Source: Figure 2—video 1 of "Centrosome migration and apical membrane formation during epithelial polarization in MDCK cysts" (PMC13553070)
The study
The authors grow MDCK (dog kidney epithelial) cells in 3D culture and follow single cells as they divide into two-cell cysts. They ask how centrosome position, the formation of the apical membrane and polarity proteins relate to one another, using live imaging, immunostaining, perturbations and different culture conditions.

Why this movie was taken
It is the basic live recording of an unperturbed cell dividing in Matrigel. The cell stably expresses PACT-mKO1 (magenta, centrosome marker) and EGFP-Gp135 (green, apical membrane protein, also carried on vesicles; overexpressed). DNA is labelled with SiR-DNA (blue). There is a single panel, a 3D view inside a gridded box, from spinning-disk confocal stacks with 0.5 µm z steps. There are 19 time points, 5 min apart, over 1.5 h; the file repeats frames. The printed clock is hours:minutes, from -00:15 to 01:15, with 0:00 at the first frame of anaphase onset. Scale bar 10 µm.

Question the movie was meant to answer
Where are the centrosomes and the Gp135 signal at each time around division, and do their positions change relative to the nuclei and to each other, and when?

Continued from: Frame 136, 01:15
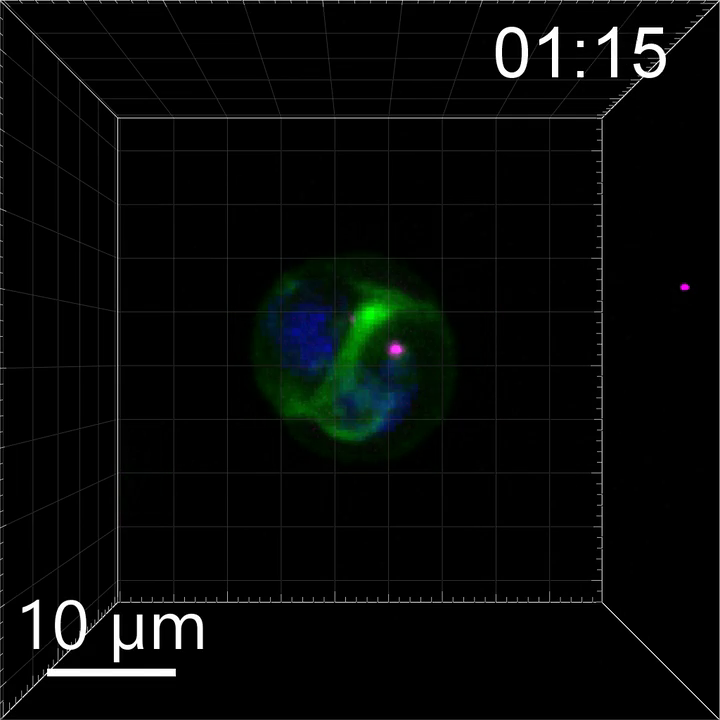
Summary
A dividing MDCK cell turns a round, unpolarised surface into a two-cell pair with a probable shared apical site. Microtubules probably carry Gp135 vesicles, but neither they nor Rab11 are labelled. From -00:15 to 00:05 the cell builds its spindle and separates its chromosomes, with the centrosomes at opposite poles and weak, even Gp135 at the surface. The furrow is evident at 00:10, when the centrosomes are farthest apart (about 16 µm), outside the DNA, and Gp135 begins to gather around both. They then reverse, their Gp135 clouds growing by 00:15-00:20, and by 00:30 the fainter centrosome has passed its nucleus to the contact-facing side. The brighter one lags beside its nucleus and becomes clearly contact-facing only at 01:10-01:15. Meanwhile the daughters compact and rotate together. Gp135 gathers in a broad band at the contact by 00:40, clears into a sharper band by 01:00, and condenses into an off-centre patch near both centrosomes at 01:15, as the matrix-facing surface dims. No lumen is visible.

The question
Partly answered. The positions clearly change. Both centrosomes lie on the outer side of the DNA at 00:10, move inward from 00:15, and lie toward the contact by the end; their separation falls from about 16 to 4 µm. The 00:25 and 00:30 frames best show that the fainter one moves relative to its nucleus. Gp135 goes from weak surface signal, through pericentrosomal clouds (from 00:10), to a contact band (00:40-01:00) and patch (01:15). Centrosome reorientation therefore begins before Gp135 focuses. However, some Gp135 lines the contact from 00:20, so its first delivery cannot be ordered confidently. Rotation and projection blur distances, and the -00:05, 00:35 and 00:55 images repeat the ones before them, so those steps cannot be timed to 5 min. One cell cannot show causation. In the same study, a p53-knockout cell with centrosomes repeats the order from clouds to contact, whereas a centrosome-depleted cell still gathers Gp135 at the contact but forms a compact, bright patch only by about 01:30-01:55. Centrosomes may therefore speed or focus delivery without being essential, though each is again one cell.

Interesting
1. The centrosomes differ in PACT brightness throughout, and the fainter reaches the contact first. This might reflect mother-daughter centriole age. The brightness difference is clear, but depth could contribute, and the link to behaviour is a guess: in the p53-knockout cell the brighter, more compact centrosome is the closer one at 00:55. Age markers such as cenexin, followed across many divisions, would test it.

2. The nuclear axis and centrosome line turn together by about 220° between 00:15 and 01:15, always the same way, and the contact turns with them. Coordinated rotation is fairly certain, and MDCK cysts can rotate in Matrigel (PMC12714399); its role in polarity here is unknown. Low-dose myosin or integrin inhibition, with centrosomes tracked in a nucleus-based 3D frame, could separate rotation from centrosome migration.

3. Gp135 first peaks toward one contact edge, then in an off-centre patch beside the centrosomes. The apical site might begin eccentrically, perhaps nearest the centrosomes or at the midbody, which recruits the apical initiation site in other work (PMC4976216). I am moderately sure of the position, since tilted membranes could mimic it, and the p53-knockout cell peaks mid-contact. Midbody and ZO-1 markers, with centrosome displacement or ablation, would distinguish these cues.

